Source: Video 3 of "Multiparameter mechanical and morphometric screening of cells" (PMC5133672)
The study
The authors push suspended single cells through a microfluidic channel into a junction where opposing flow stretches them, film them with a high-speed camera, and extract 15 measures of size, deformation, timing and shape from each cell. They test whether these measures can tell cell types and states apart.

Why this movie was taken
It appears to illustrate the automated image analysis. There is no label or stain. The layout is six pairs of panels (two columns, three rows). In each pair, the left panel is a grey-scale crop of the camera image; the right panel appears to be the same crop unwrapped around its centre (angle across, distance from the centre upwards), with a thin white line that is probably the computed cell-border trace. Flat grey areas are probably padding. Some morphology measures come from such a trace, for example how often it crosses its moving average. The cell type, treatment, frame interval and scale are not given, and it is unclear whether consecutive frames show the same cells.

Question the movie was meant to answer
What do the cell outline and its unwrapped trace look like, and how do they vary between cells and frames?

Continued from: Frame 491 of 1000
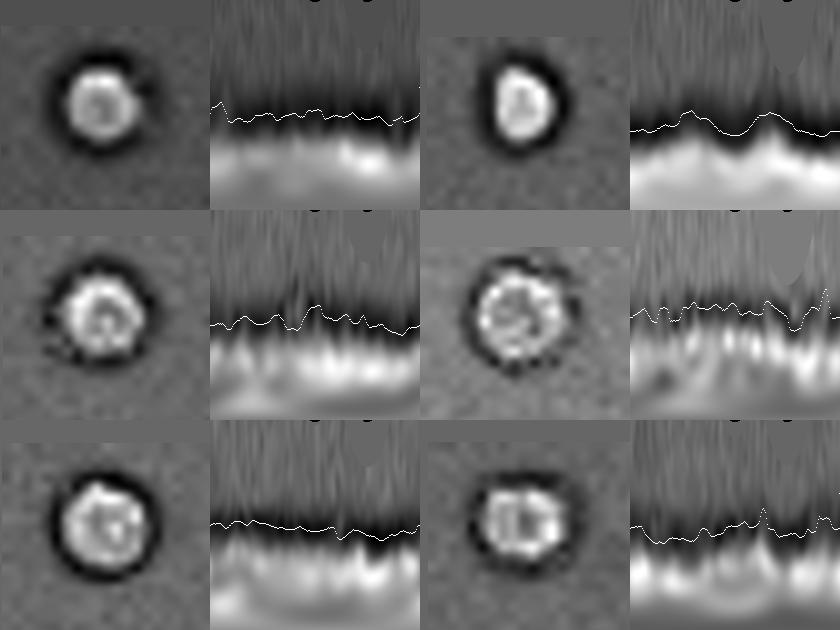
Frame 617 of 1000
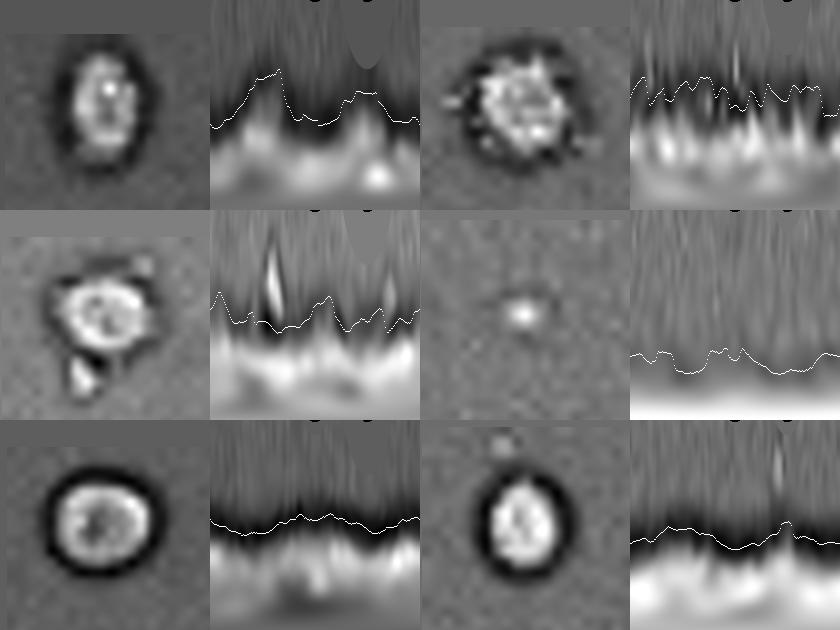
Flow takes some two dozen further cells through the junction, and most complete the same course, entering nearly round and leaving drawn out. The upper left panel shows an unusually long loading: a small cell stays stretched for many frames, alternating between slim and fuller shapes before it leaves, as expected if it lingers near the centre between the opposing streams. A middle left cell begins wider across the stretch axis and finishes modestly elongated along it. The current granular upper left cell is moderately drawn out, with two broad, unequal border peaks, while the large, smooth lower left cell is slightly wide across the axis, consistent with inlet shear or compression.

Surface integrity varies widely. One body at middle right was a cluster of small granules with no clear single cell; the granules shifted about and it never drew out into a spindle, while its border trace cut inside the cluster. It could be a cell breaking up, as in apoptosis, where cortical contraction drives blebbing and fragmentation in other systems, or an aggregate of debris. The current middle left cell has a separate bright body that its trace excludes, while the upper right cell is thickly ringed. Such cells may be stressed or dying, but without a viability marker this is a guess.

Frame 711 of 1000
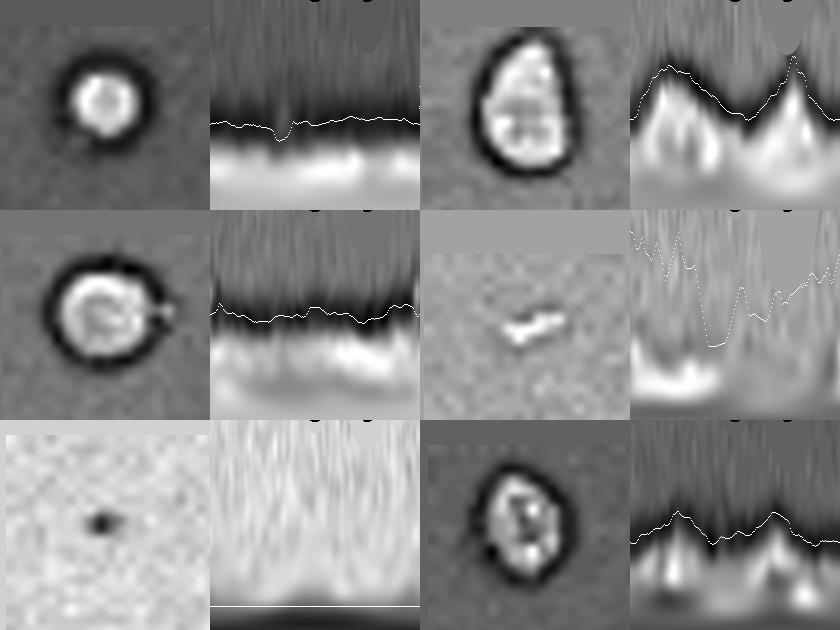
Flow draws out cells with disrupted surfaces as well as smooth ones. At middle right, a ringed cell elongates with bodies left near one pole; at upper left, a thickly ringed cell narrows with bodies beyond both poles. Each is a single passage, which supports loosely held blebs or fragments being carried poleward. The lower right cell goes from rough and round to long, with two tall border peaks, before debris arrives.

The large upper right cell is egg-shaped, with one tapered pole and one flattened flank, but it entered already about one and a half times as long as wide and has not lengthened since. Its shape may therefore be intrinsic, or acquired before it came into view. A lower left cell grew a pale nose across the stretch axis, then lost it, and a pale shape appeared first at one side and then at the other. That fits a second, fainter body passing alongside at another depth better than a protrusion of the cell itself; a closely related device focuses cells at two stacked heights (PMC6445007).

The small, smooth upper left cell and the larger middle left one stay round, with a single small body on the latter's flank. Their load is unknown, so their roundness does not establish stiffness.

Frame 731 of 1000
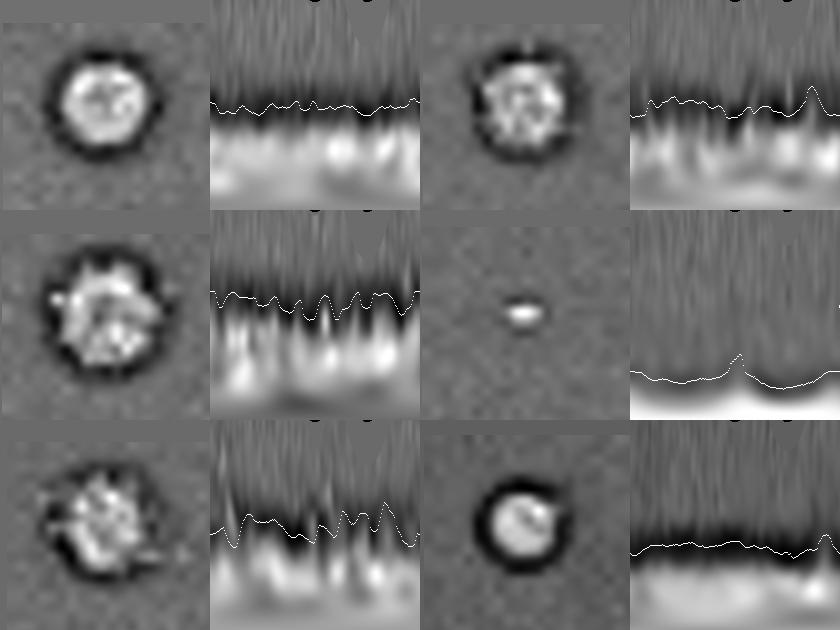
Flow squeezes the large upper right cell in a sudden step. It holds its egg shape, with one flattened flank and a length about 1.4 to 1.55 times its width, then within two frames it narrows to more than twice as long as wide. It broadens to 1.8, slims again to about 2.2 and ends slightly bent, while its overall length keeps increasing until near the end. The flank flattening disappears at the step. Gradual change of texture and size marks this as one cell, whose cortex and interior yield, partly recover and yield further until a round, ringed cell replaces it.

The lower right cell narrows, then takes a D shape, flat on one flank and pointed on the other, before slimming into a spindle. The small upper left cell takes a similar shape and trails a fine thread from one pole. This suggests opposing streams load the two flanks unequally. Crosswise oval and then rounder cells follow in both panels, new arrivals probably shaped by inlet shear.

The middle left cell stays nearly round, tapers once toward bodies at its flank and lengthens slightly before a ringed cell appears. Another ringed cell replaces the lower left debris. Their jagged traces report surface disruption, not stretch.

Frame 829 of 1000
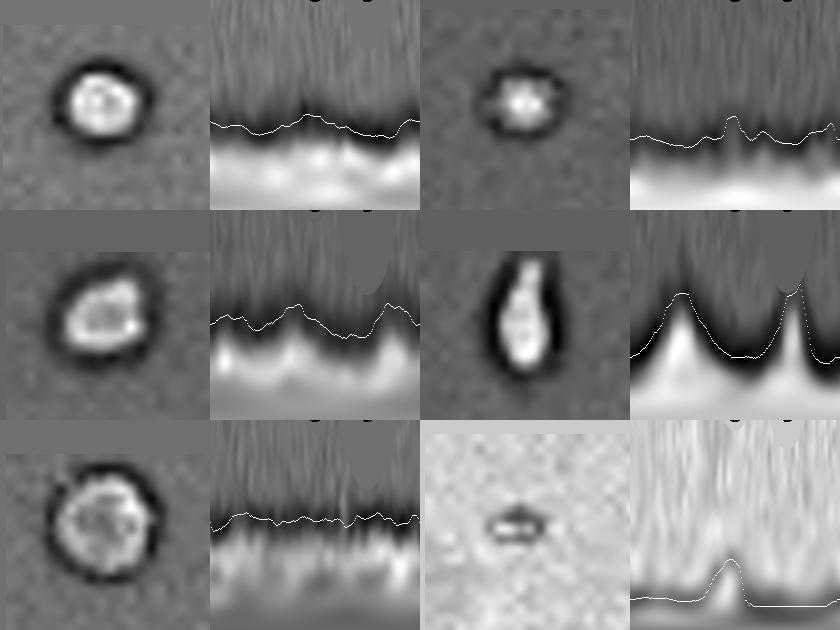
Flow is holding a markedly tapered cell near the junction. At middle right, a smooth-bodied cell has a broad end and a long, narrow tail along the stretch axis, giving one wide and one narrow border peak. It is already a teardrop when it first appears and changes only slightly since, from about 1.7 to 1.9 times as long as wide, so the tail is not seen forming. It may have been drawn out earlier, or be a lasting feature such as a stretched bleb or a joined small cell. The broad end may hold the nucleus, which usually resists deformation, but nothing here marks it. The tail meets the padding, so its full length is not measured. The granular elongated body just before was another cell.

About twenty other passages end in this interval, most with the cell drawn out along the shared axis. A ringed cell elongated at lower left with many bodies still along its flanks, so poleward sweeping is not general and probably depends on attachment or load. The lower left cell is now round with a nearly level border, probably under little load. The middle left cell has just arrived angular with one flattened side, suggesting an intrinsically irregular shape. Lower right now holds only debris.

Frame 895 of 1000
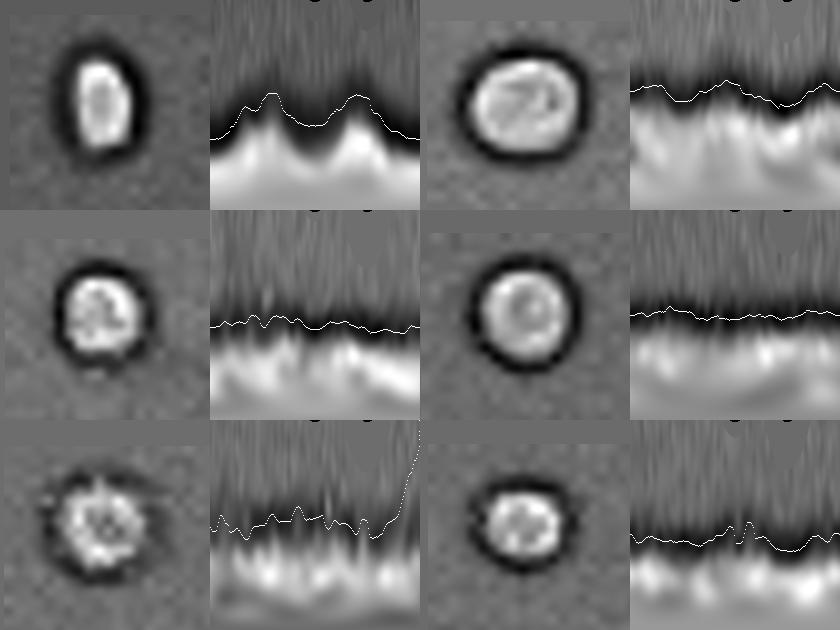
Opposing streams bend the middle right teardrop to and fro while drawing it out. It bulges to one side, slims to a spindle, bulges to the other side, slims and bulges again, its length ranging from about 1.8 to 2.4 times its width, with two steep border peaks. This is one cell, so its broad part is repeatedly compressed and released as it probably swings across the junction's centre; a nucleus there did not hold it wide. A small smooth cell and then larger round ones follow, so recovery after exit cannot be followed.

The smooth upper left cell stays round with a level border, then becomes narrow with two border peaks and slightly unequal flanks, probably as its cortex and interior yield on entering strong extension. At lower right, a smooth round cell likewise becomes oval before a smaller one replaces it.

The lower left cell with a few surface bodies elongates moderately, and a different, more heavily ringed round cell follows, so no rebound is shown. The new cell's trace shoots outward at one angle, which is probably failed tracing near surface bodies rather than a protrusion. The large upper right cell is slightly wide across the stretch axis, as inlet shear could produce.

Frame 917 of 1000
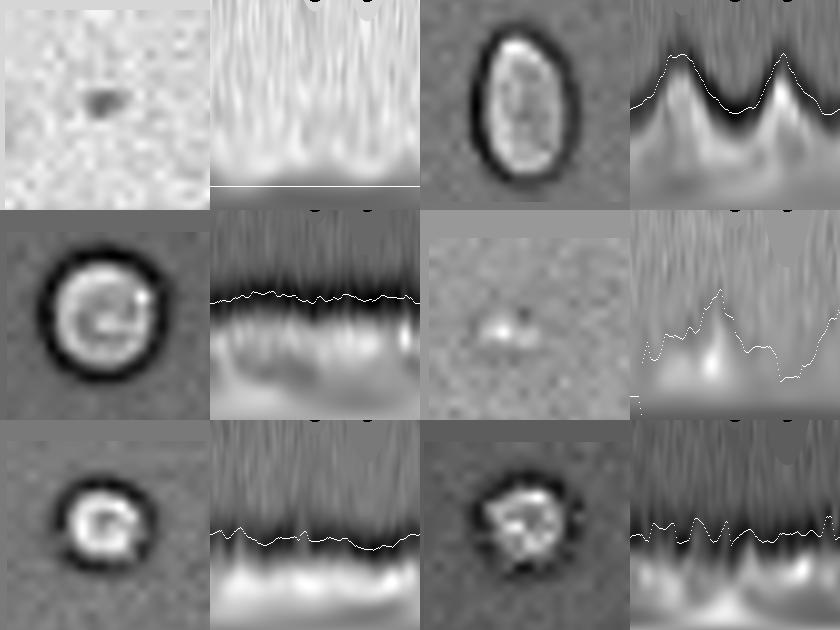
Flow turns the large upper right cell from wide to long, in the order expected if compression or shear in the inlet precedes junction stretching. It holds its crosswise oval at first and slowly rounds up with a slightly angular outline. Then, within a few frames, it lengthens along the stretch axis with one flattened flank, and its two border peaks rise. If this is one cell, its cortex and interior yield mainly on entering strong extension; the flattening fits unequal opposing flow.

The narrow upper left cell draws into a pointed spindle before debris replaces it. The middle right cell tilts and becomes egg-shaped, and the small lower right cell lengthens sharply; debris and a rough, round cell follow, so recovery is unseen.

The ringed lower left cell elongates with bodies still crowding its flanks, again showing that poleward sweeping is not universal; its jagged trace mixes strain with surface disruption. A small round cell now replaces it, and a large, smooth one fills middle left.

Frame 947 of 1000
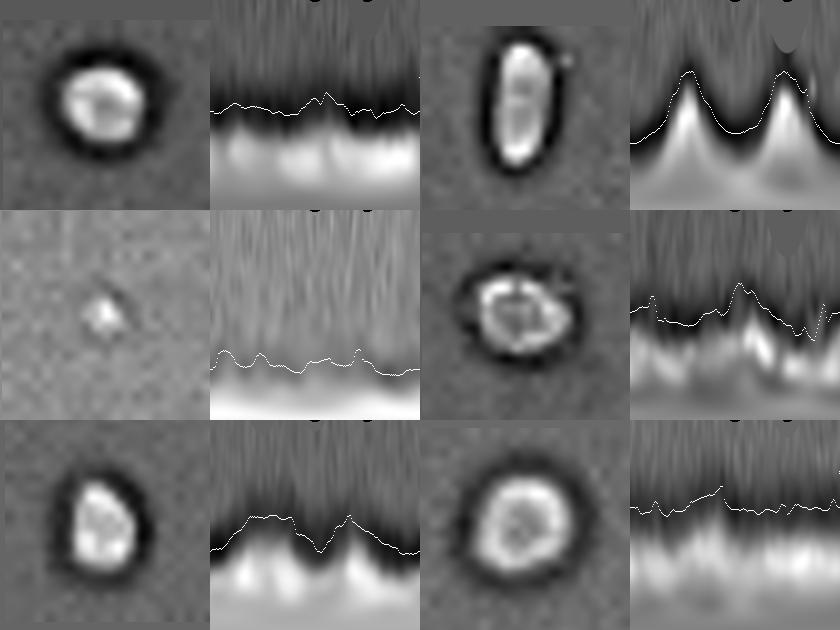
Flow draws out the large, smooth middle left cell and brings a granular cluster against it late in the passage. The cell stays round and becomes slightly oval before any cluster is in view. Then, as it lengthens, the cluster lies against one flank and in the following frames against the opposite flank; the cell flattens on whichever side faces it and ends as a D shape before debris replaces it. Extension therefore began without contact, but contact or altered flow around the neighbour probably flattened the cortex, so flank flattening need not always mean unequal opposing streams. The switch of sides suggests that cell and cluster changed places near the junction's centre, or that a second cluster came from the other channel. The cluster could be a fragmented cell or aggregated debris; the trace follows the intact cell.

At upper right, a small smooth cell tilts as an oval, then aligns and elongates along the stretch axis to 1.9 times its width, fitting shear before junction loading. The small body beside it shifts position around the cell, suggesting rotation or a loosely held fragment.

The lower left cell becomes egg-shaped late in its passage. Smooth lower right cells stay nearly round after a ringed one leaves, while the new middle right cell is rough and pointed across the stretch axis, perhaps from shear or a surface protrusion.

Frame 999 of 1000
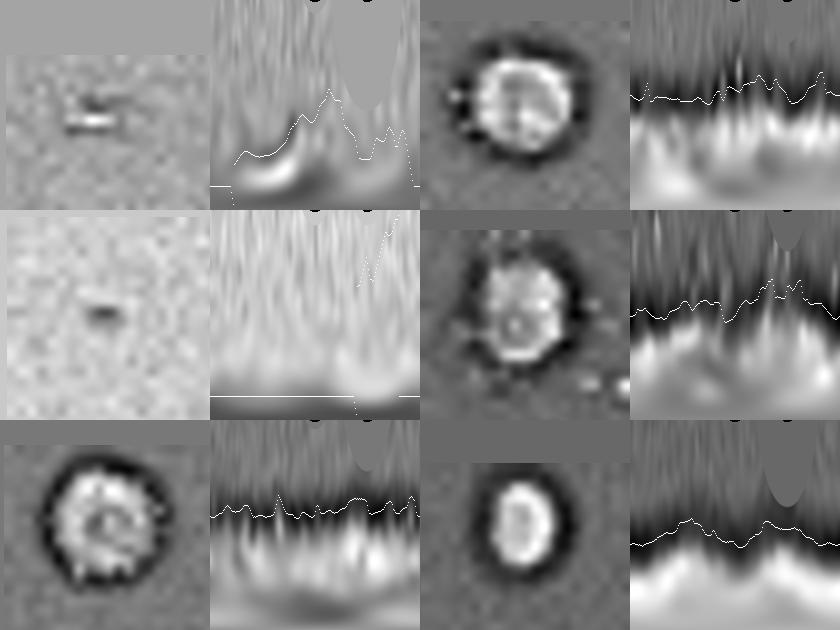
Flow brings a final turnover in which few cells in view are strongly strained; most now have disrupted edges instead. The lower right cell becomes a long body with two tall border peaks; rounder cells follow, and the last of them ends as a smooth oval along the stretch axis, modestly loaded. At lower left, a small cell goes from crosswise oval to narrow, back to nearly round, and narrow again within one passage, fitting shear before the junction and then repeated squeezing between the streams with partial recovery. The middle right cell slowly becomes oval before a heavily ringed one replaces it.

That ringed cell and the new one at upper right stay nearly round while surrounded by small bodies, so their jagged traces reflect surroundings more than strain; upper left and middle left hold only debris. At middle right, some bodies lie well clear of the border, suggesting shed fragments. However, for several frames the specks sit in regular, nearly symmetrical positions on both flanks, which could come from diffraction or image sharpening, so not every ring need be blebs or fragments. Recovery after cells leave is not shown.

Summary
Suspended cells tend to be rounded by cortical tension, while cortex, cytoplasm and nucleus together resist stretching. Each panel plays one cell's passage through the junction, then switches to another; about 200 cell passages are shown, with debris between them. At least two are shown twice, so the panels share no common clock. Cells typically enter about as long as wide (median 0.97 along the stretch axis) and reach about 1.5 before the passage ends; nearly all complete passages end with measurable elongation. Most yield within a few frames of being round. In over a quarter of passages the cell then broadens and lengthens again (243, upper right; 261, upper left; 731, upper right), and some flatten on one flank, then the other (159, lower left; 895, middle right). Swinging between the opposing streams, with partial recovery, explains this best, as companion recordings of the whole junction show single cells doing so at 2 µs per frame. Some cells are elongated or tapered from their first frame, so their shape is not a measured response. Recovery after exit is not shown. Without a scale or frame interval here, rates and stiffness cannot be measured.

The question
Largely answered for shape. Round, smooth cells give nearly level traces (frame 1, upper and middle right; frame 731, upper left); stretched cells give two peaks per turn (frame 243, upper right). Crosswise objects shift those peaks by about a quarter turn (frame 405, middle right, debris). Lobes make the peaks unequal (frame 405, upper left), and surface bodies add jagged spikes (frame 731, lower left). Debris can produce broken traces (frame 999). Variation between cells is plain, and change within one cell can be followed inside each passage. Cell type and load remain unknown, and some spikes reflect surroundings or failed tracing rather than cortex.

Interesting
First, elongation is often not steady: cells are squeezed, partly recover and are squeezed again. A closely related assay counts falls in aspect ratio as relaxation and uses their rate as a cell marker (PMC6445007); part of such a fall may reflect the cell's path across the centre. I am fairly sure of the alternation, less of the cause; tracking position with shape would test it.

Second, some cells lie wide across the stretch axis before elongating (279 to 353, lower left; 895 to 917, upper right). About 30 passages start clearly crosswise and most of them end lengthwise. Inlet shear may preload the cortex; varying inlet length and flow rate would test it.

Third, small bodies surround many cells, and edge roughness rises modestly just before elongation. They could be blebs, fragments, or an effect of focus or diffraction. Confidence in any one is low; membrane and annexin V staining, myosin inhibition and bead controls with the same optics would separate them.

